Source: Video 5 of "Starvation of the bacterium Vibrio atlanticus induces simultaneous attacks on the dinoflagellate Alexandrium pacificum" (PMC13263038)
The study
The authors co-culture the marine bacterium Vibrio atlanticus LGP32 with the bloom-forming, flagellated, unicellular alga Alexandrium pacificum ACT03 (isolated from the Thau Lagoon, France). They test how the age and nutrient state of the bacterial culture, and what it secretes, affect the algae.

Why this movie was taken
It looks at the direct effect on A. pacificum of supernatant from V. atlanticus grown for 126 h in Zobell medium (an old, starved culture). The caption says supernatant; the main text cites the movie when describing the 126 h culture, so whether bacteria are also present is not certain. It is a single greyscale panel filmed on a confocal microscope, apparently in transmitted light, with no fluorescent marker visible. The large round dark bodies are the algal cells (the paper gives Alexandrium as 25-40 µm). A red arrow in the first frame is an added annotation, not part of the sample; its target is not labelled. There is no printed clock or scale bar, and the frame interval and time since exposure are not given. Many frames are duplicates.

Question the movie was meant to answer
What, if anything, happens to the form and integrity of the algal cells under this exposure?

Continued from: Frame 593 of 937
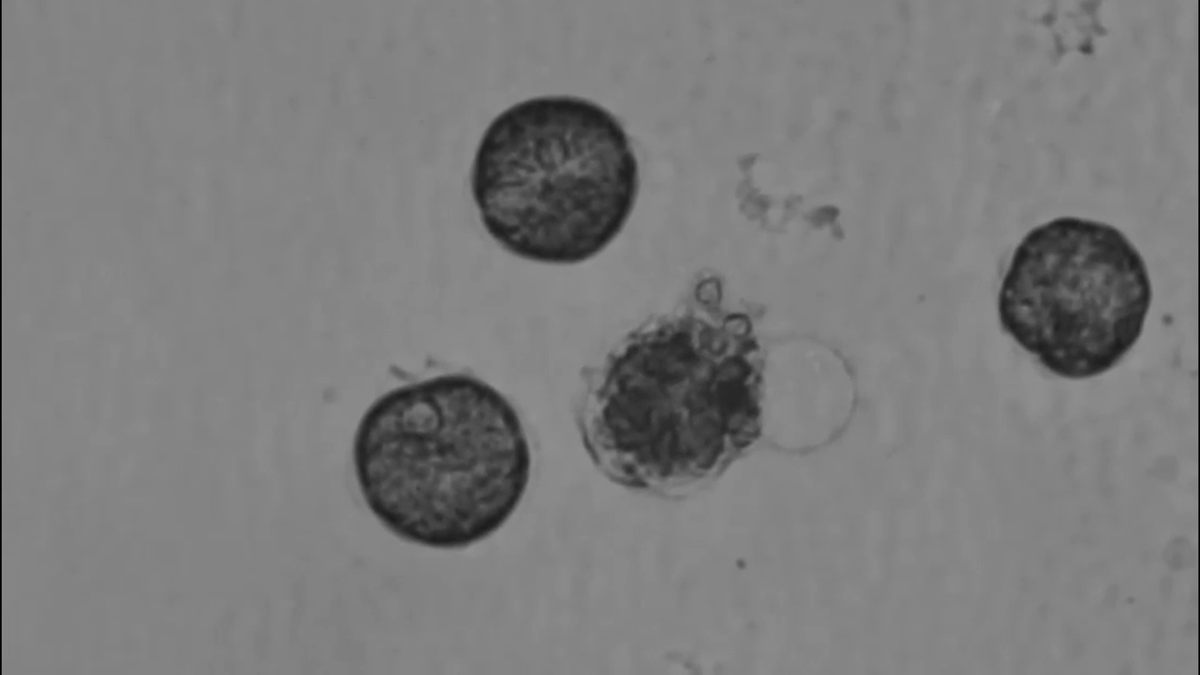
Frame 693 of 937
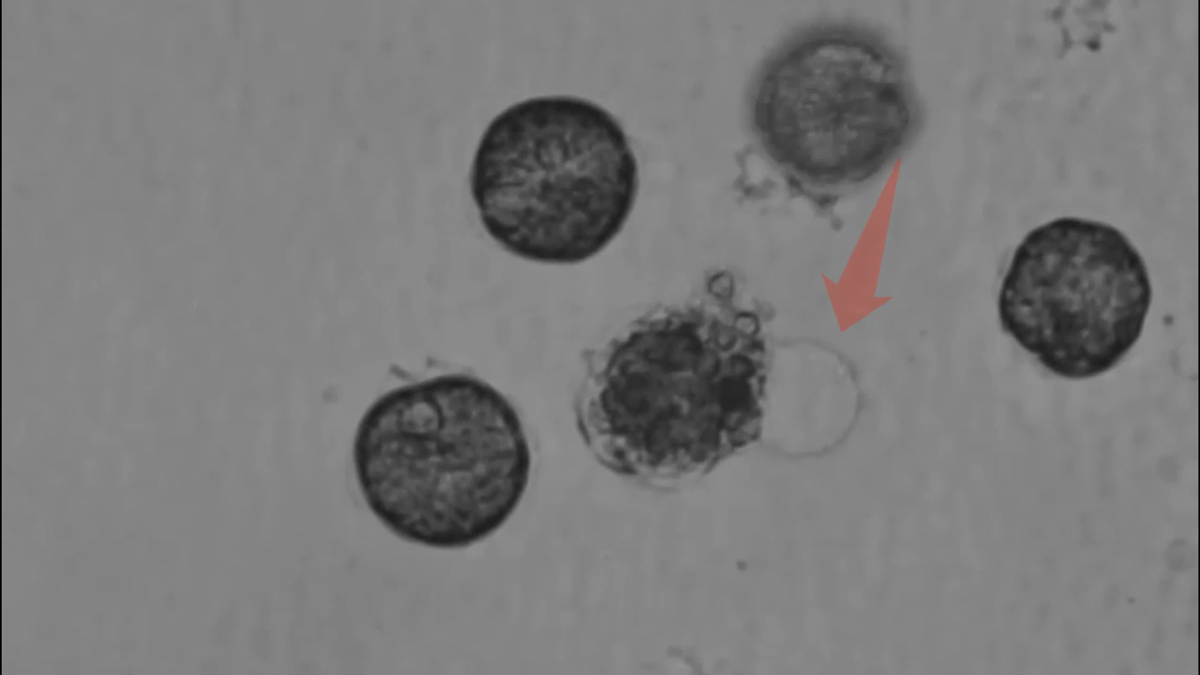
The breached alga's remains have nearly stopped changing: they have probably lost the pressure that drove contents out, leaving coarse chloroplast-rich clumps inside a loose envelope. The ring-like vesicles persist at the breach, and no new material escapes. The bleb, by contrast, swells a little further early in the interval, by about 4% in radius, and then holds that size with a thin, faint but unbroken outline. Its membrane therefore still holds, probably under some tension, beside a cell that has already failed. The returning annotation arrow points at the bleb's margin, which suggests the bleb is what the authors are marking.

Late in the interval another alga appears abruptly beside the particle chain, slightly out of focus and with a rounded, apparently continuous margin. It probably swam in, so some cells remain motile, though it could be the earlier swimmer returning. As it arrives, the breached cell, its vesicles and its bleb shift slightly together, perhaps nudged by the flow it creates; they are therefore still joined. A simultaneous small focus change may explain the altered texture inside the cells.

The three resting neighbours remain intact.

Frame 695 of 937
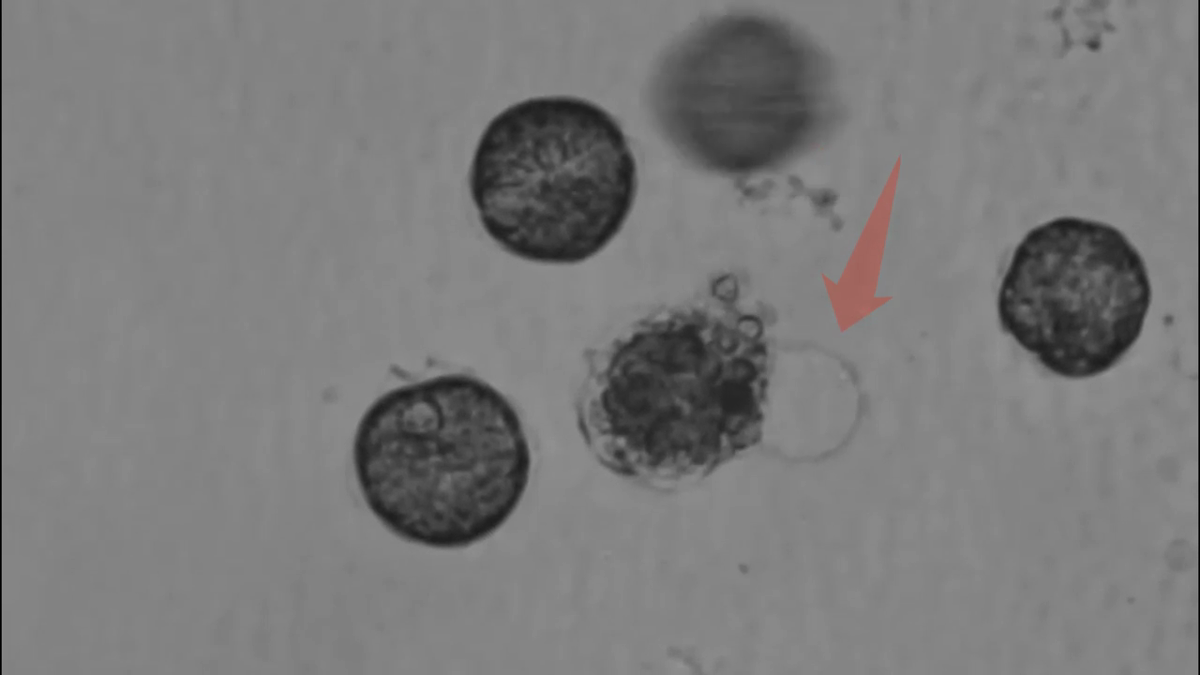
The newly arrived alga is actively swimming, so at least one cell still has working flagella this late in the exposure. It moves by about half its own diameter toward the cell with radiating chloroplasts while the three resting cells stay put, which rules out bulk drift. Its contents smear into streaks and its margin blurs, probably from fast travel, spin or a change in depth, so its surface integrity cannot be judged here.

As it passes over the particle chain, the visible parts of the chain keep their place and links. The swimmer therefore probably moves above or below the chain without catching it, and the flow it makes at this distance is too weak to deform so light an aggregate noticeably.

The breached alga, its ring-like vesicles and the bleb shift very slightly together, again as one joined unit. The bleb keeps its clear interior and thin, continuous outline, so the disturbance is too weak to rupture it, and no new contents escape.

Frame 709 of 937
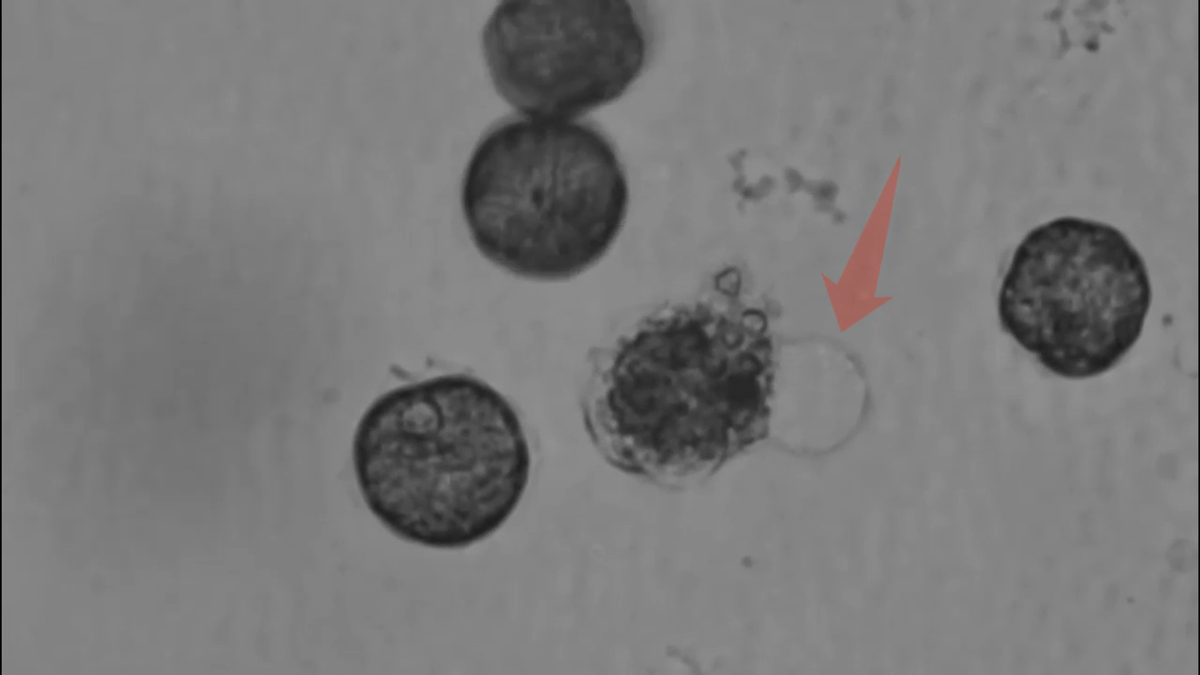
The swimming alga runs into the cell with radiating chloroplasts, travels around its upper side and then shoves it. First contact barely moves the resting cell. After a brief separation, renewed contact shifts it abruptly by about a tenth of its diameter, away from the swimmer. Its radial pattern changes and a dark central spot becomes clear, while the other resting cells look unchanged. It was therefore probably tilted or pushed in depth. This cell is resting loosely, but whether it could swim is unknown. Its margin stays continuous through the collision, as does the swimmer's visible margin, so both envelopes are at least strong enough to survive this contact.

A large, diffuse shadow meanwhile sweeps past on the far side of that cell, probably another alga swimming well out of focus. If so, at least two cells are motile at once, and the movement seen so far need not come from one returning individual.

The breached alga, its vesicles and its clear bleb shift slightly together, probably with the disturbed fluid, without rupture or new release.

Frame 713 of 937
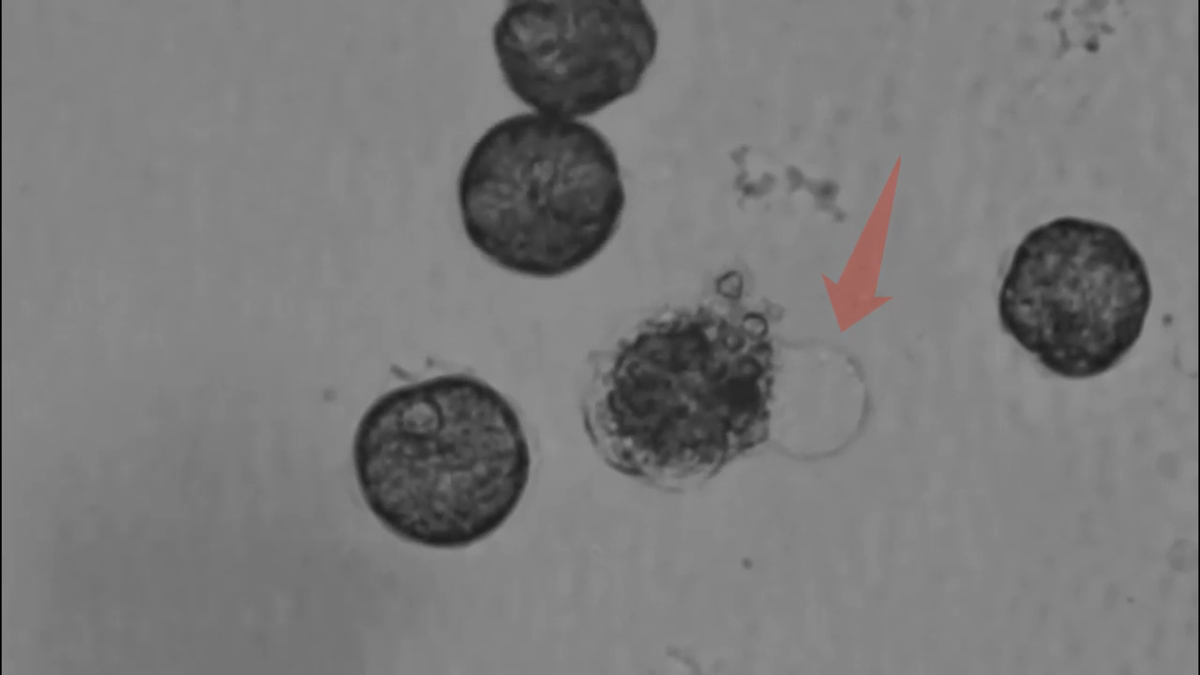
The swimming alga stays pressed against the cell with radiating chloroplasts and keeps moving over it. Its internal pattern changes abruptly and its edge sharpens as it shifts by a small fraction of its diameter, so it has probably rolled or changed depth under flagellar drive. Its visible margin is now clear enough to look slightly angular, as armour plates could make it, and continuous, with no bleb; part of the cell lies outside the field.

The cell beneath it is nudged a few percent of its diameter farther from the breached alga. Its radial pattern, blurred by the first shove, becomes clearer again around the dark central spot, so it is probably still rolling or changing depth as it settles against the swimmer. Its envelope still holds.

The diffuse shadow travels past the neighbouring resting cell and starts to leave the field while that cell stays put. This directed movement strengthens the case for a second motile alga, well out of focus.

The breached alga's vesicles and bleb shift very slightly together, with no rupture or new release.

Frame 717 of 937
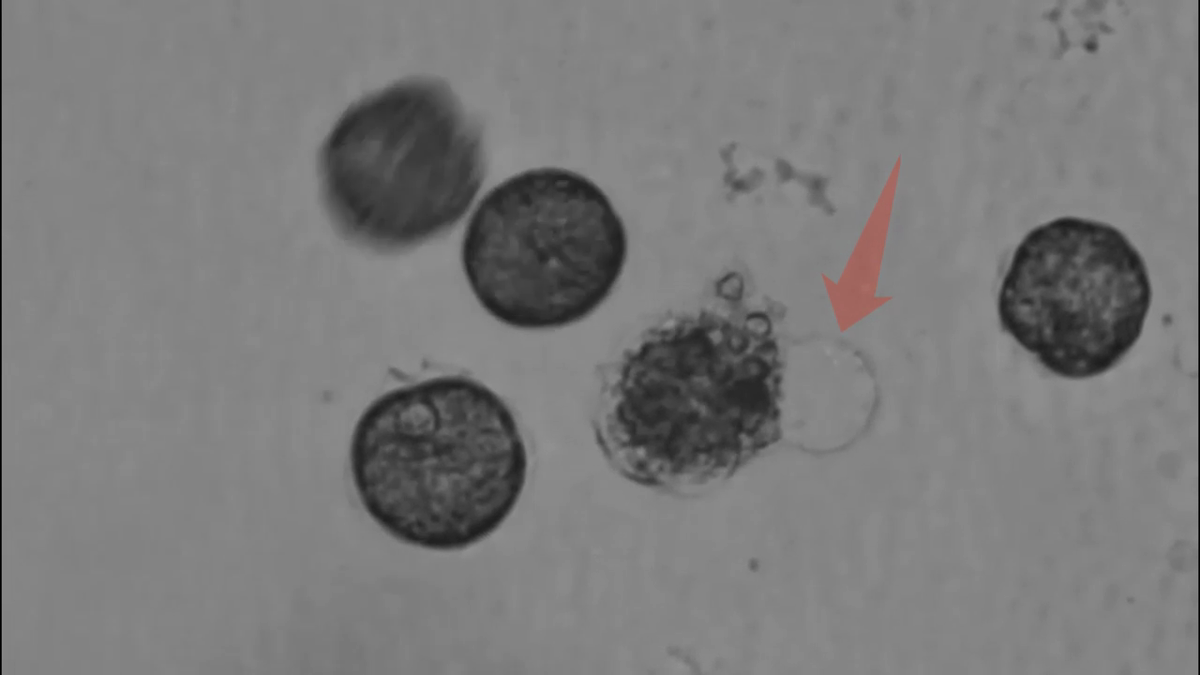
The swimming alga delivers its strongest shove yet, then slides around the flank of the cell with radiating chloroplasts. It first blurs while still pressed against that cell and drives it ahead. It then travels more than its own diameter around the side away from the particle chain, leaving the resting cell displaced by about a third of a diameter toward the breached alga. Streaked contents fit fast spin and thrust from working flagella. The pushed cell's radial pattern blurs and its central spot shifts, so it probably also rolled, which confirms that it is only loosely settled. Its margin stays continuous.

The breached alga, its vesicles and its bleb move together away from the oncoming cell without contact, while the particle chain shifts toward the path just vacated. These opposing movements suggest displaced fluid, not stage drift. The bleb keeps its size and thin outline and nothing new escapes, so even this stronger flow neither bursts nor detaches it. The diffuse shadow has almost left.

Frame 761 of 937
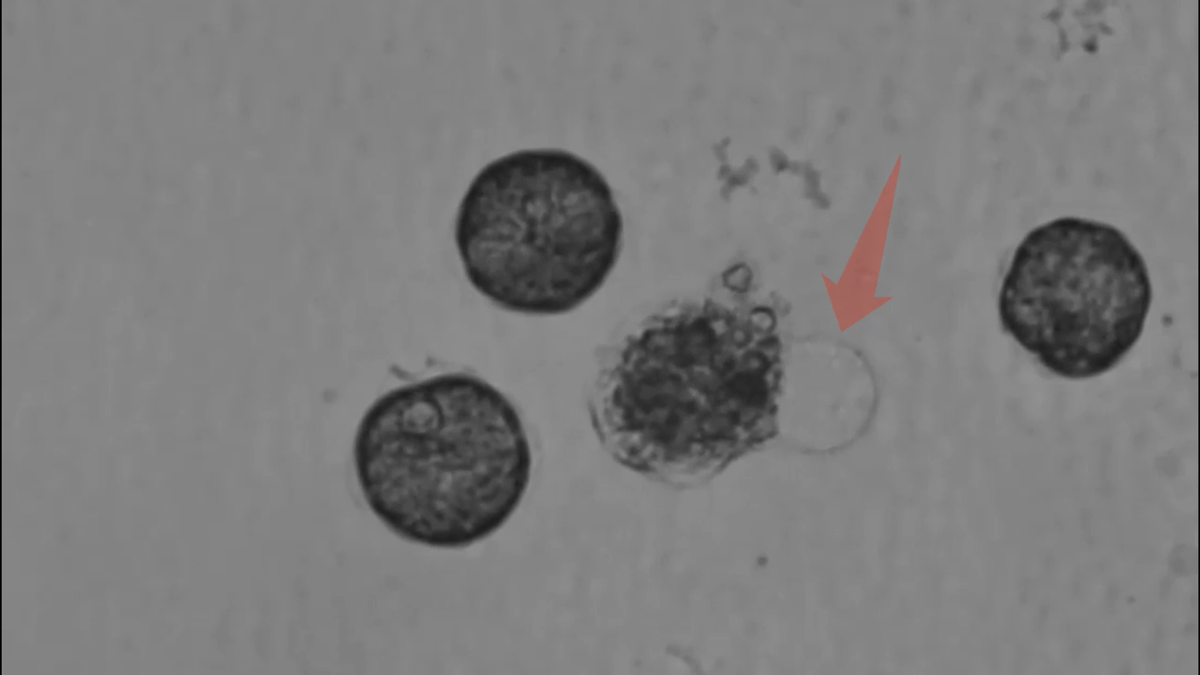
The cell with radiating chloroplasts is settling after the collision. The swimmer leaves the field early in the interval, so its flagella still drive fast, directed travel after repeated contact. The pushed cell then creeps about a tenth of its diameter back from the breached alga, while its radial pattern gradually returns around a dark centre with paler spots. The other resting cells' texture barely changes, so this cell is probably rolling or changing depth. At this size water drag stops coasting almost at once, so the continuing creep suggests residual flow, gravitational settling, slight recoil of a mucus tether or weak flagellar activity. Its margin stays continuous, so the shove left no visible injury.

The breached alga and its vesicles shift slightly, perhaps with a small roll, since the vesicles move toward the bleb side while the bleb itself hardly moves. The bleb keeps its size, clear interior and thin outline, and no new contents escape, so the remains have returned to near-steady state.

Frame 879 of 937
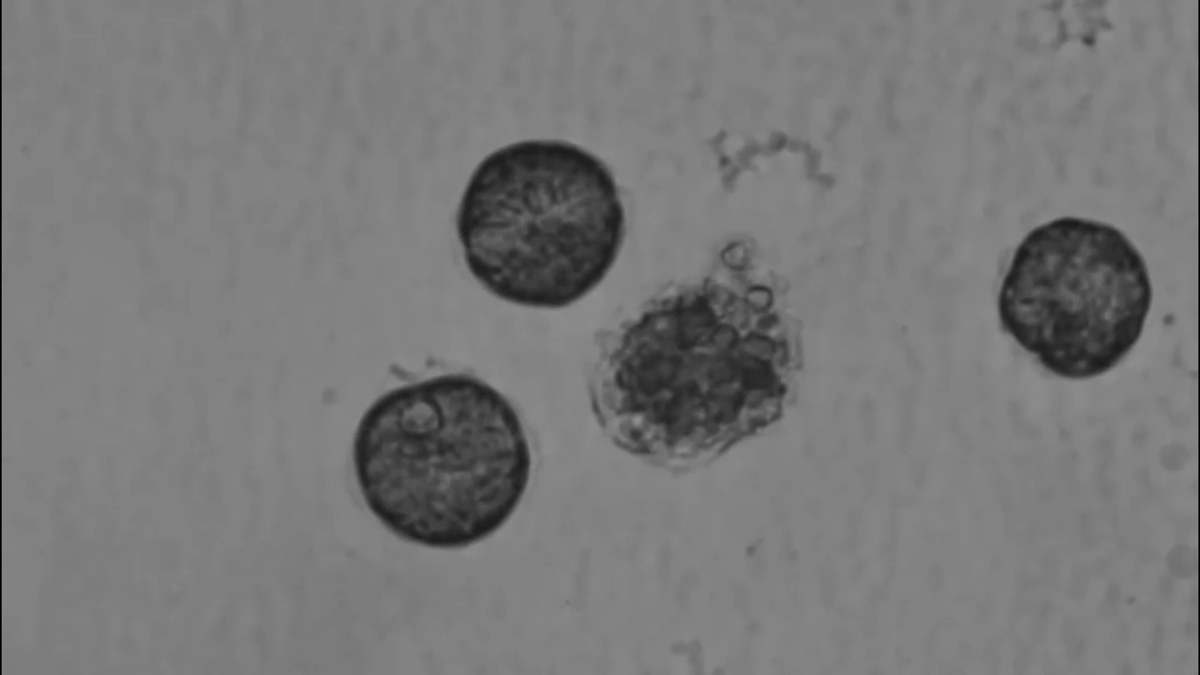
The bleb finally fails: its thin membrane holds a round compartment of almost constant size through the first part of the interval, then collapses in two quick steps. First the outline wrinkles and pulls in toward the cell, fading most along its lower side while the upper arc still stands. By the next distinct image the compartment is gone and ragged sheets line its former base. Loss through the lower wall, followed by recoil of the membrane onto the cell, fits this order. Focus loss is unlikely, because the ring-like vesicles and the neighbours stay sharp. The bleb had grown larger and fainter-walled well before this, so a stretched membrane probably weakened until it could no longer bear its tension. The earlier swimmer's flow may have contributed, but the bleb survived that disturbance and no swimmer is visible now.

The clear fluid disperses without a visible plume, and no pigmented clumps stream out, fitting a bleb nearly free of organelles. The adjoining contents then loosen slightly and paler gaps open near the older breach. After this rapid step the remains barely change. The near-steady state noted earlier was therefore only a pause.

The three resting neighbours keep continuous margins, so visible lysis remains confined to one cell.

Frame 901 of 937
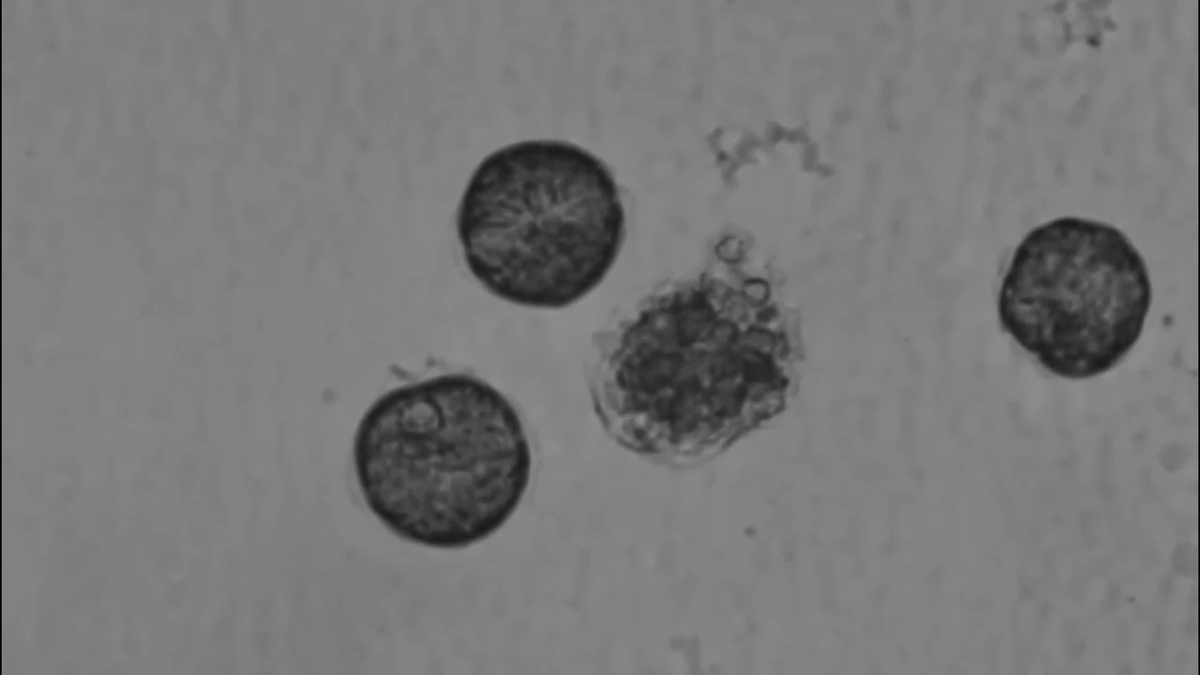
The lysed alga has passed into a passive state: with both the breach and the burst bleb open to the medium, it probably has no pressure difference left to drive further change. Its chloroplast-rich clumps keep nearly the same arrangement, the ragged sheets still line the former bleb base, and no new bleb forms or material escapes. The membrane there shows no sign of resealing.

The remains and both ring-like vesicles creep together toward the particle chain by a few percent of the cell's diameter, so the vesicles are still tethered. A loose speck below the cell drifts farther the same way, which points to weak residual flow, not movement by the dead cell. The three intact neighbours stay put, perhaps because they are heavier or lightly attached. The cell with radiating chloroplasts has stopped creeping and keeps its pattern, so it has settled after the collision, and all three margins remain continuous.

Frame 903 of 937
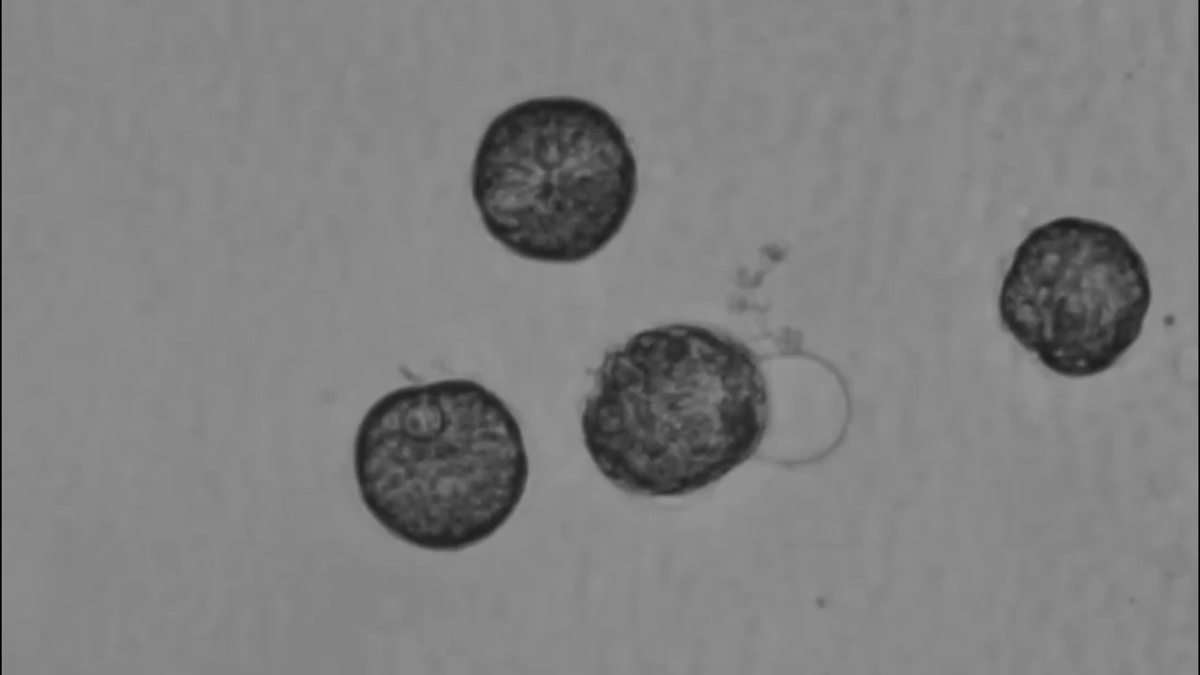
The lysed alga has not healed: the recording has almost certainly jumped back to an earlier time. Within one step the bleb is whole again, the breach is closed, the ring-like vesicles are gone and the pigmented contents fill the cell. The particles are also back beside the bleb, and the cell with radiating chloroplasts has returned to its place before the collision. Membrane resealing could not reverse all of these at once, so this is neither recovery nor a second bleb.

This stretch is probably not a repeat of what was shown but comes from shortly before the first frame. The damaged cell is about 3% smaller in area than at the first frame, with a smoother upper margin and a slightly smaller bleb, which extends backward the slow swelling seen before the breach. Its neighbours match the first frame closely, including a rounded inclusion in one.

The jump sets an early and the final state side by side. Early on, the damaged cell still holds dense contents close to its margin, despite its bleb. Afterwards it is coarse clumps in loose sheets, consistent with loss of cytoplasm and cortical support. The neighbours came through without visible injury; the radiating cell differs mainly in position and tilt, as expected from the shove.

